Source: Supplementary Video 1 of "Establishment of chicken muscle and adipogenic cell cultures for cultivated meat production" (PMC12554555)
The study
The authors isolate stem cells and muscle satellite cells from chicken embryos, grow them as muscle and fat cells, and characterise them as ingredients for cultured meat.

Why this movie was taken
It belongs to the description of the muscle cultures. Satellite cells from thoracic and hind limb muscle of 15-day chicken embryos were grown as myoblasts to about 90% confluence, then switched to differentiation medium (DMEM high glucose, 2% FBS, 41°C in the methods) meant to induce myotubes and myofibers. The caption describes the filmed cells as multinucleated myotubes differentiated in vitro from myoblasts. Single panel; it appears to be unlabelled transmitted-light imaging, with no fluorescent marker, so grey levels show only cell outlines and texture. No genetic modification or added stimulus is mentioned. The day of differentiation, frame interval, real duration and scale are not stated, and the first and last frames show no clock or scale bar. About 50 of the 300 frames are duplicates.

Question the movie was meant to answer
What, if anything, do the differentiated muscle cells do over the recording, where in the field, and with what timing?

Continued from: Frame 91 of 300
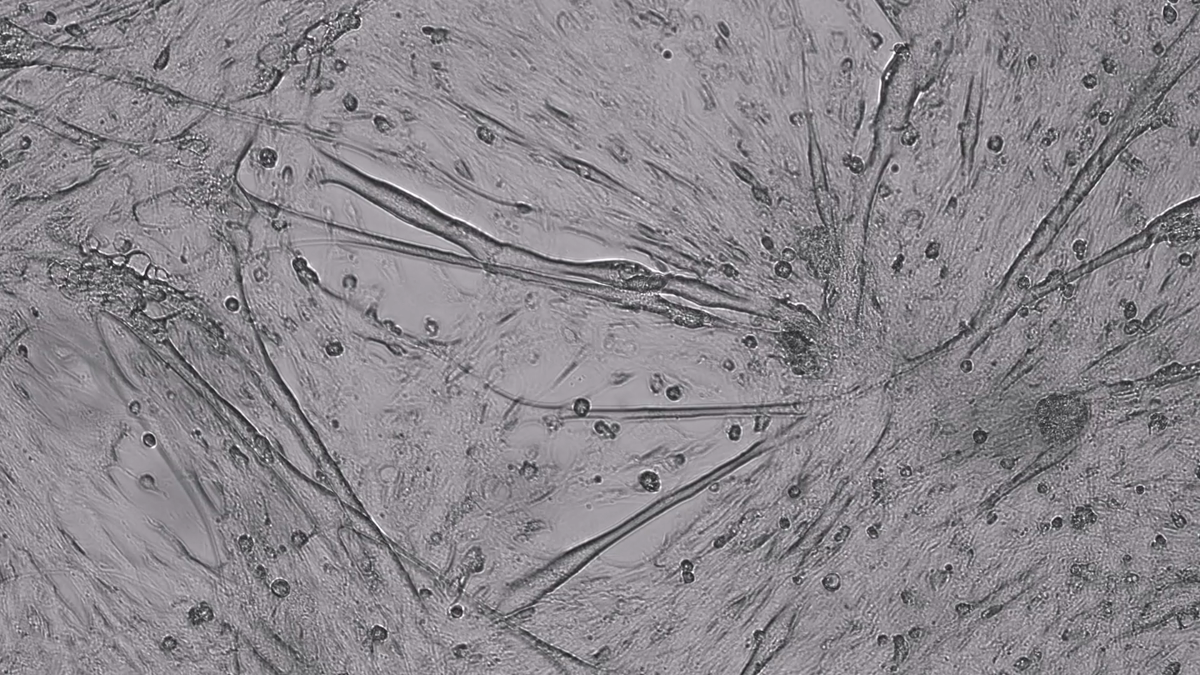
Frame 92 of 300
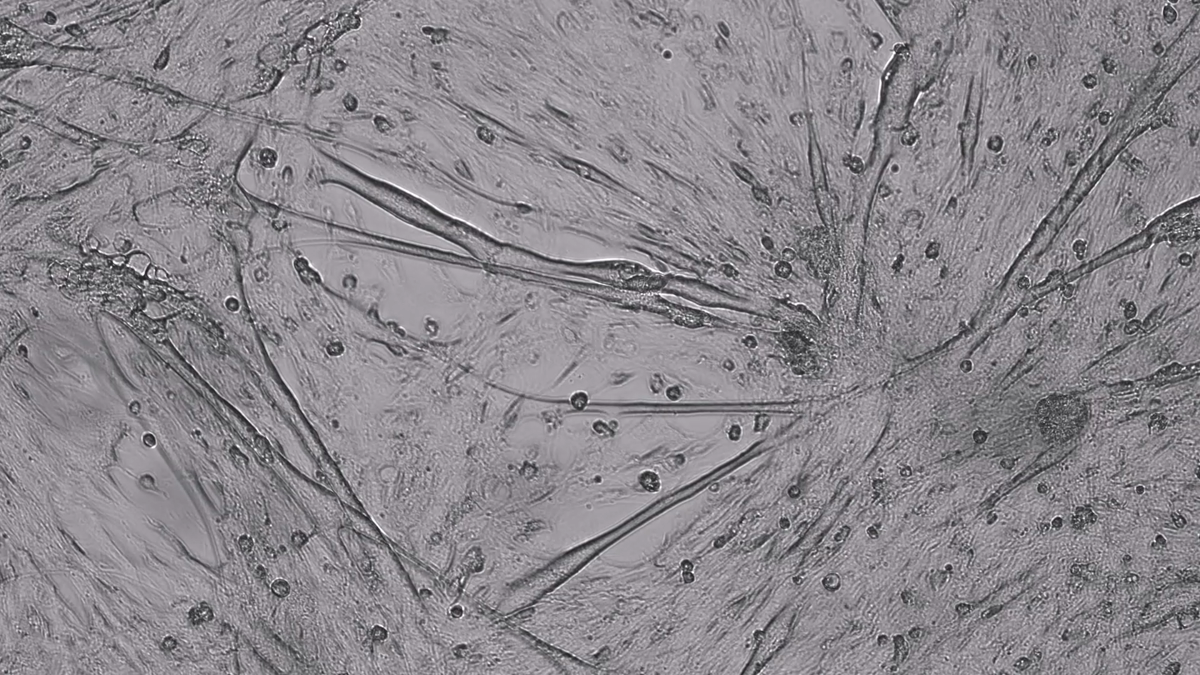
The thin myotube contracts within a single step, the first abrupt movement in this recording. It shifts sideways, away from the oblique tube, by roughly a third of the diameter of its attached round cell, and loses some of its bow. Its two ends also draw together: the beaded strand at the far end is pulled toward the hub by nearly a fifth of that diameter, the round cell is carried away from the hub, and the sheet where the tube enters the hub is tugged slightly toward the tube. Most loose cells in the gap, the oblique tube and the thick branched tubes stay almost still, so this is neither stage drift nor a network-wide contraction.

A tube that merely became slack or lost an anchor would not straighten and pull both ends inward, so active shortening is the best reading. It is probably a twitch driven by calcium release from the sarcoplasmic reticulum acting on actin and myosin, although nothing here reports calcium. The early movement ran the opposite way and more slowly, which now fits relaxation from a previous contraction better than a slipped anchor. Whether the tube returns will help test this.

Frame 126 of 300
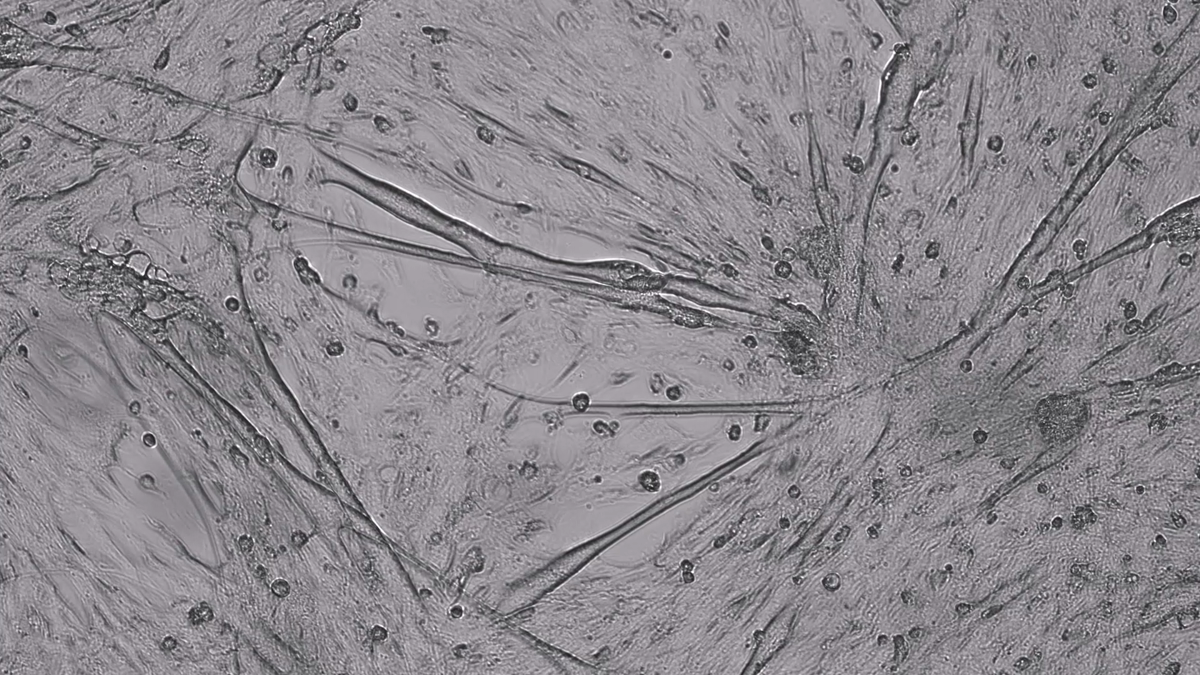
The thin myotube completes its contraction and then relaxes slowly. It goes on straightening for about five more frames, until its round cell has moved nearly half of its own diameter from rest around frames 96–98. From about frame 100 it bows back toward the oblique tube at a nearly steady pace. By frame 126 it has regained a little under half of the distance. The return is tens of times slower than the onset, and the beaded strand at the tube's far end is let back out as the tube lengthens. The thick branched tubes, the far-side tubes and the aggregate hold still.

A fast rise followed by slow recovery is the expected order for a muscle contraction: calcium release and cross-bridge force come quickly, while calcium reuptake and cross-bridge detachment take longer and the stretched sheet then pulls the tube out. That sequence is inferred, because only movement is visible. The early frames probably showed a similar recovery. The blurred shadow beyond the oblique tube has meanwhile moved further toward that tube's hub end, so it tracks neither the onset nor the relaxation of the thin tube, and its steady progress argues against a restarted clip.

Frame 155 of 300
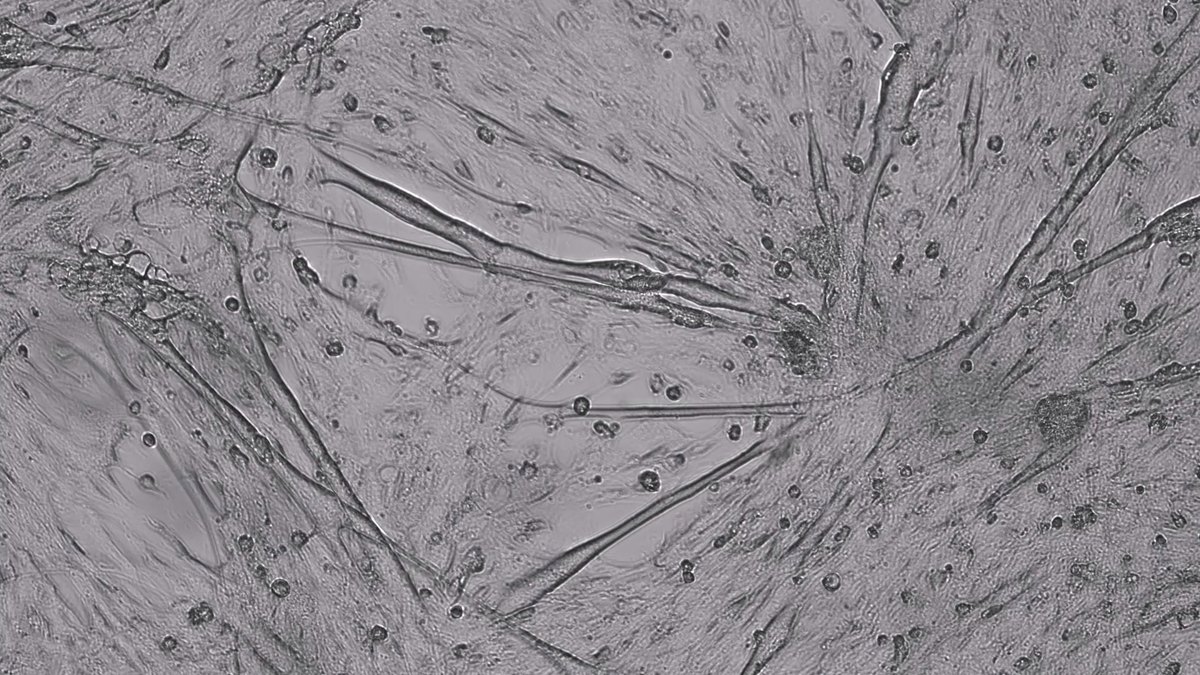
The thin myotube finishes most of its relaxation. It keeps bowing toward the oblique tube, speeds up around frames 133–137, and then slows, so that by frame 155 it has regained about four fifths of the distance covered by the contraction. Over the interval its round cell moves a little under a fifth of its own diameter, while most loose cells in the gap stay nearly still. The beaded strand at the far end moves back away from the hub. The thick branched tubes, the far-side tubes and the aggregate keep their positions.

A slow, nearly steady phase followed by a faster one resembles the biphasic relaxation measured in isolated myofibrils (PMC7932984). Similar kinetics may operate here, but sideways displacement is not force, and an anchor that gives way late could bend the curve in the same manner. The early frames had the same speeding up before the tube settled, so both recoveries seem to follow one course. That supports a repeated contraction cycle in this tube rather than passive creep. No other tube takes part, so coordination between tubes is not evident here.

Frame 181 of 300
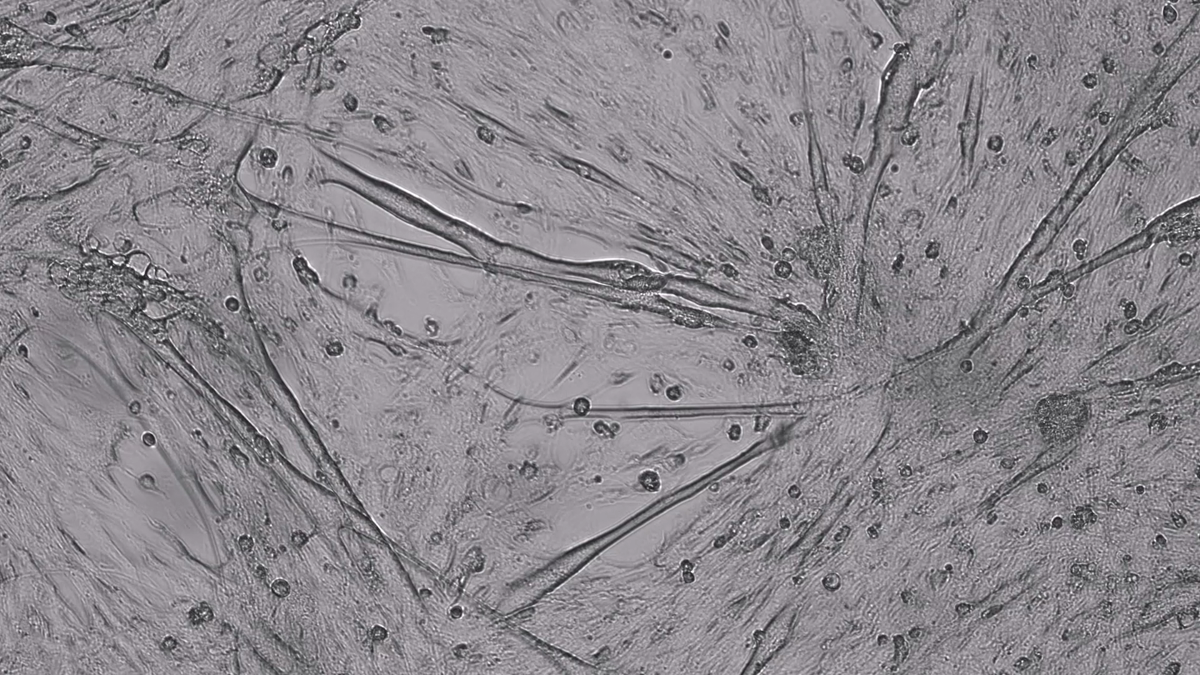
The network is at rest, with the thin myotube making only the last slow part of its return. Its round cell settles toward the oblique tube by about a thirtieth of its own diameter over the interval, and the movement is fading. That fits the end of relaxation, when little active force is left and the sheet's elasticity sets the shape.

The oblique myotube does not contract. The darkness at its hub end in frame 181 is the blurred shadow that has been crossing the sheet from the spindle-cell patch, and it now overlaps the tip; the edges of the tube beneath it do not move. On the hub's other sides, the paired tubes keep their junction, and the granular clumps and the dense aggregate keep their spacing. No tube other than the thin one has been seen to start a contraction so far.

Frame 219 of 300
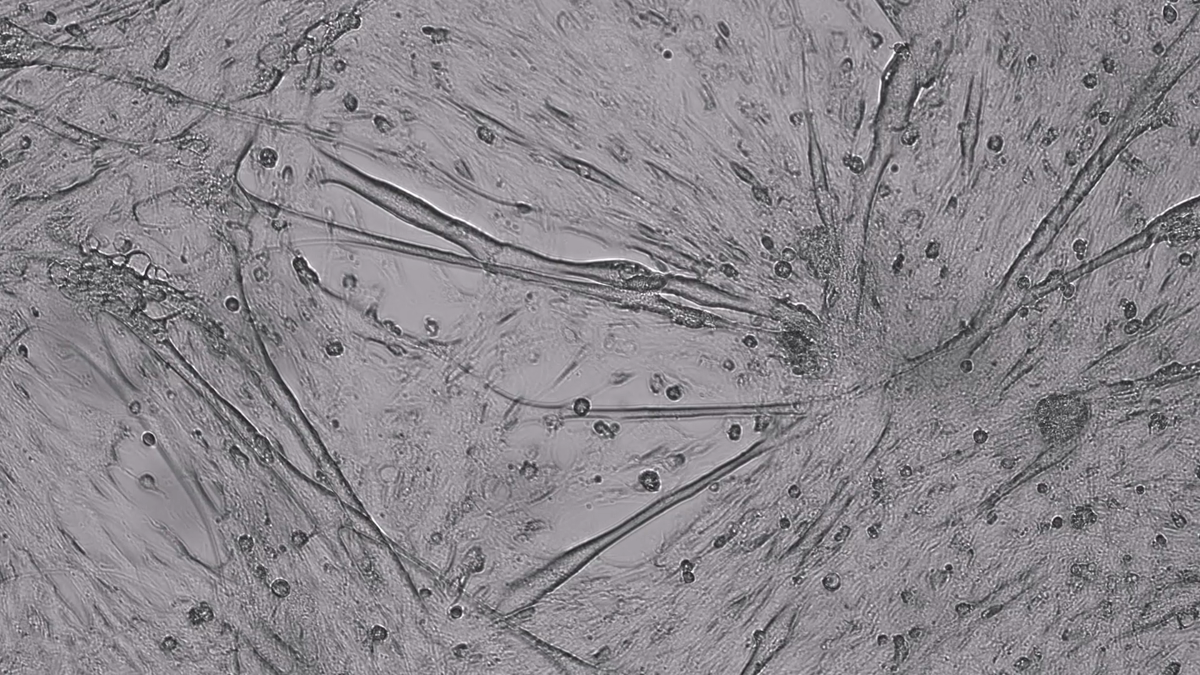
The myotube network rests throughout this interval. The thin tube and its round cell settle toward the oblique tube by only about another fortieth of that cell's diameter, so the tube has almost recovered the bowed shape it held before the jump at frame 92. Returning to nearly the same place after a contraction points to an elastic attachment that was stretched but not torn.

The oblique tube's hub end looks paler and more slender again because the drifting shadow has moved off it toward the thin tube. The tip does not move, so this is neither gathering nor relaxation of the attachment. The aggregate, the granular clumps and the far-side tubes keep their spacing. With the tube quiet for so long after its recovery, it seems to spend much of each cycle at rest, though the real length of the pause is unknown.

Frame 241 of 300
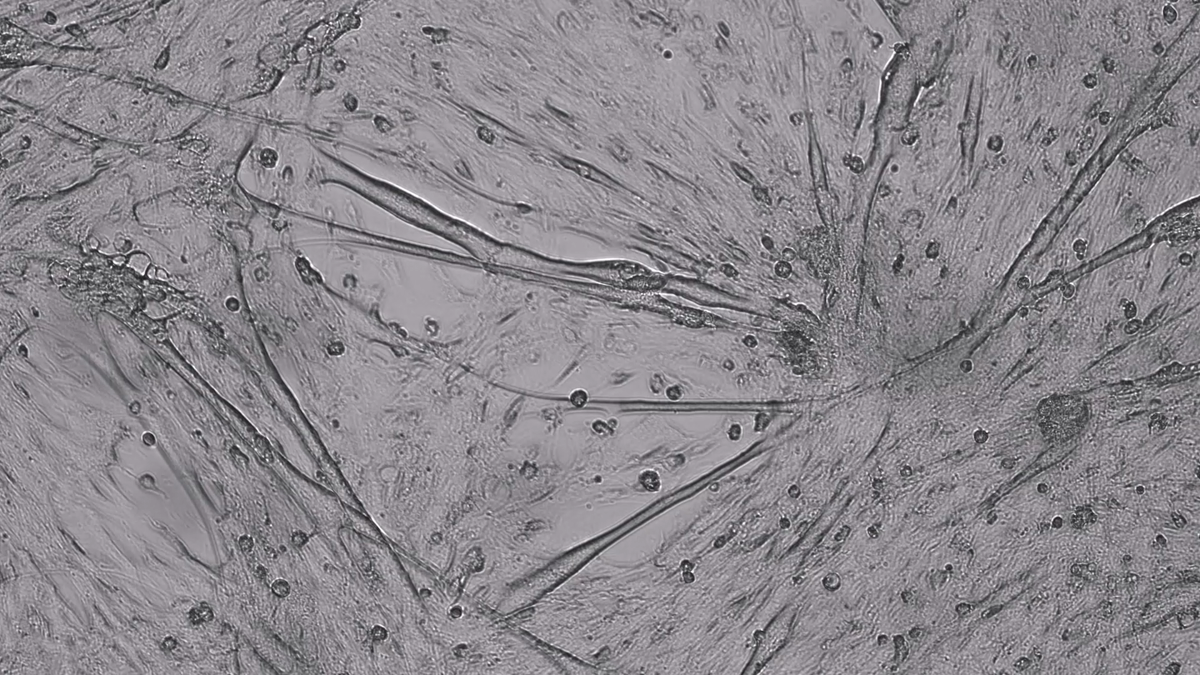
The thin myotube contracts a second time. It rests through frame 227, barely stirs at frame 228, and jumps away from the oblique tube at frame 229, carrying its round cell by a third of that cell's diameter in one step. It reaches nearly half a diameter around frames 233–236 and has begun a slow return by frame 241. The beaded strand at its far end is again pulled toward the hub, and the sheet at the hub end is drawn slightly toward the tube, so the tube shortens between its anchors. Most loose cells in the gap, the thick branched tubes, the granular clump and the aggregate stay almost still.

The onset, 137 frames after the jump at frame 92, closely repeats its size and time course. A stereotyped event of this kind fits all-or-none excitation of one tube, such as a spontaneous action potential that triggers calcium release, better than anchor slip or a pull from a neighbour. Neither voltage nor calcium is reported here. The shadow has moved on since the first contraction, to the tube's hub end, so this is not a replayed clip. No other tube joins in.

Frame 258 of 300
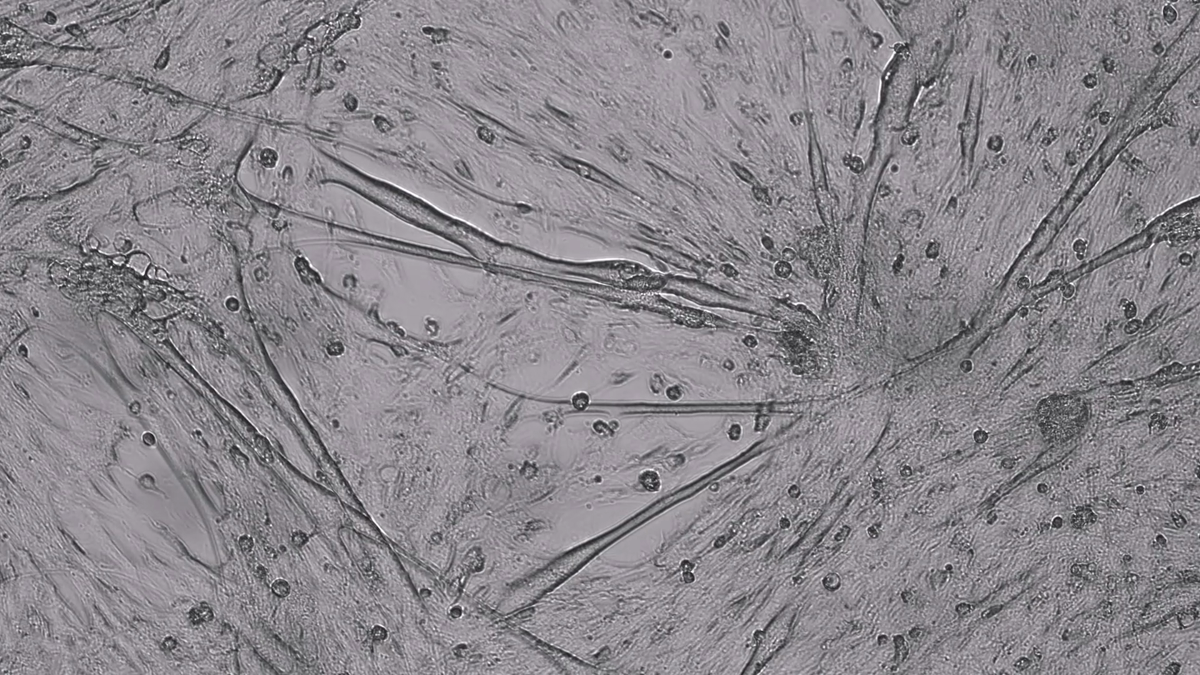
The thin myotube is relaxing steadily. Its round cell moves back toward the oblique tube by about an eighth to a sixth of its own diameter over the interval, without a pause. By frame 258 it has regained about two fifths of the distance covered by the second contraction. The beaded strand at the far end is let out as the tube lengthens.

This pace is close to that after the frame 92 contraction, when a comparable part of the distance had been regained after a similar number of frames. The match supports a set course of calcium removal, cross-bridge detachment and elastic recoil in the same tube, though only the movement can be seen. The dark shape at the tube's hub end is the drifting shadow passing over the tube and a small stationary cell beside it, so it shows no strain between them. The thick branched tubes, the granular clumps they meet and the aggregate stay still, so activity remains local.

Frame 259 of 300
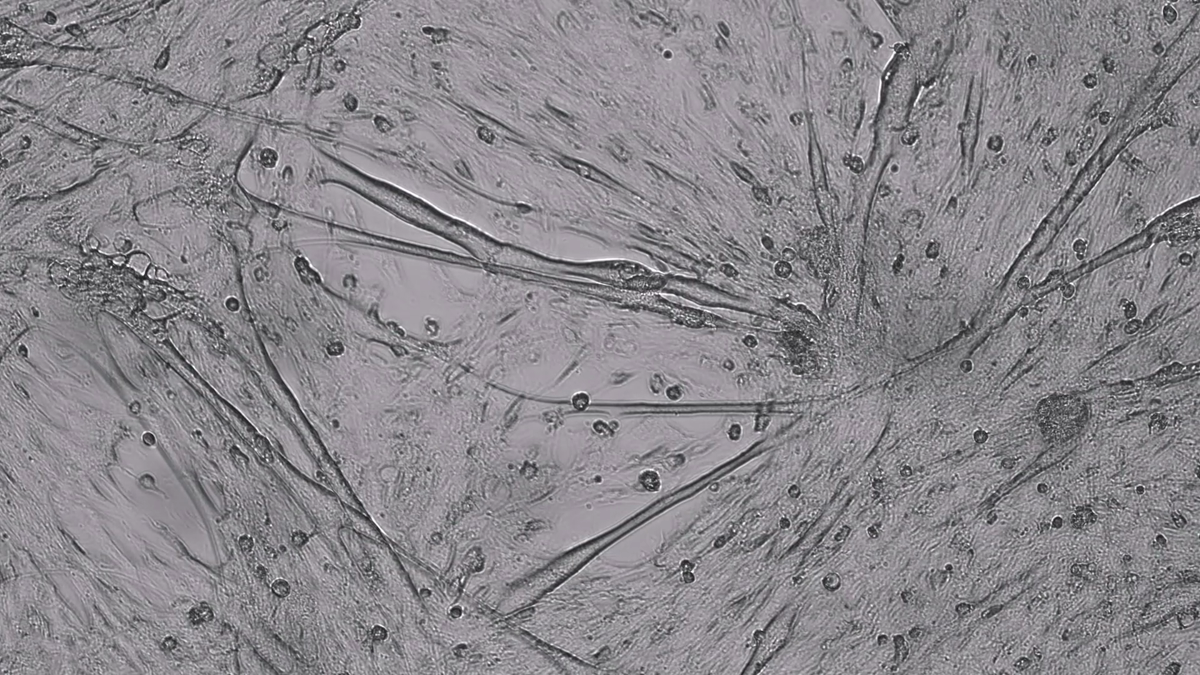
The myotubes show no new activity across this single-frame step. On the aggregate's side of the hub, the paired tubes keep their junction, the round cells stuck along them and their curved path inward. The aggregate, its fan of spindle cells and the slender tube-like cell leaving its lower edge also hold their spacing. Only fine texture differs, and no cell edge moves with it, as expected from image encoding.

The thin tube and its round cell remain almost where they were at frame 258. At the pace of the relaxation under way, one step should move that cell by only about a hundredth of its diameter, so the apparent stillness does not mean that the return has stopped. The tube still runs straighter than at rest before frame 229, so some actomyosin tension probably remains, and no strain from it reaches the aggregate's side of the sheet.

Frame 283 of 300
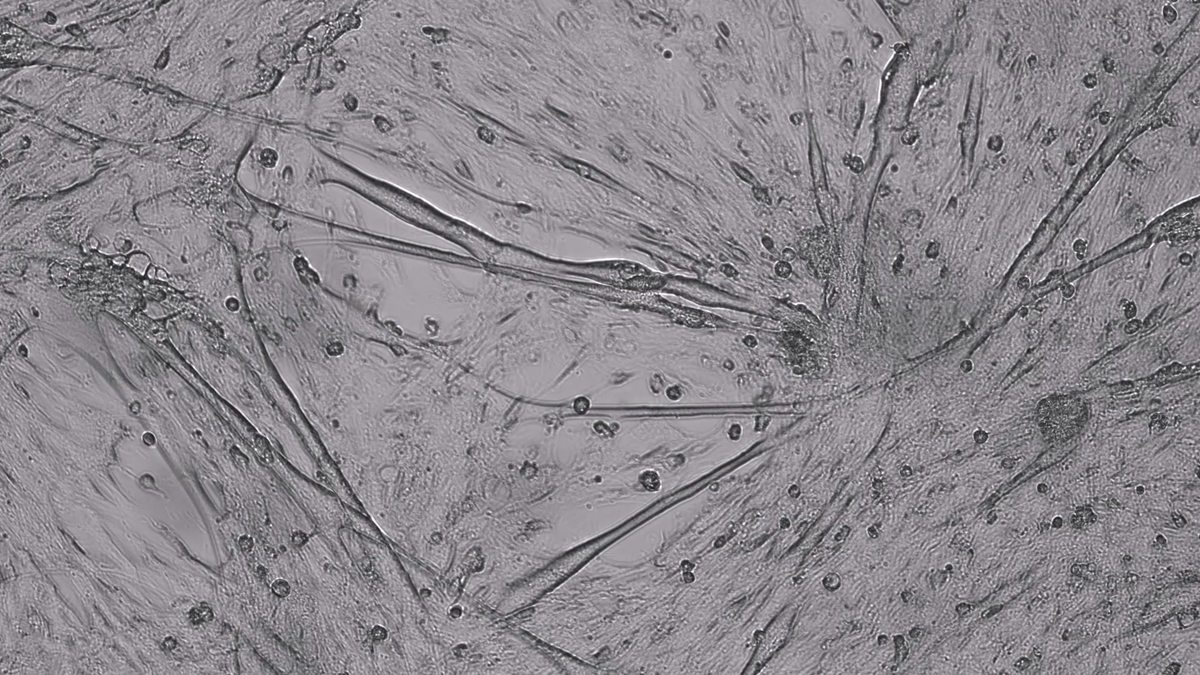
The thin myotube nearly completes its second relaxation. Its round cell moves back toward the oblique tube by almost a fifth of its own diameter, fastest around frames 270–273, and then slows. By frame 283 it has regained about four fifths of the distance covered by the contraction. The faster phase comes about 43 frames after onset, as it did after the frame 92 contraction, and the beaded strand at the far end is again let out. Most loose cells in the gap, the granular clumps, the thick branched tubes and the far-side tubes hold still.

The two cycles therefore share onset, size and recovery, which fits one excitable tube going through the same sequence of activation, relaxation and elastic recoil. A slipped anchor would be unlikely to reverse twice along the same course. Two starts give one interval, too few to tell a regular rhythm from irregular firing. The drifting shadow emerges on the other side of the tube and comes into better focus as a small looped particle, while the small cell beside the tube stays put.

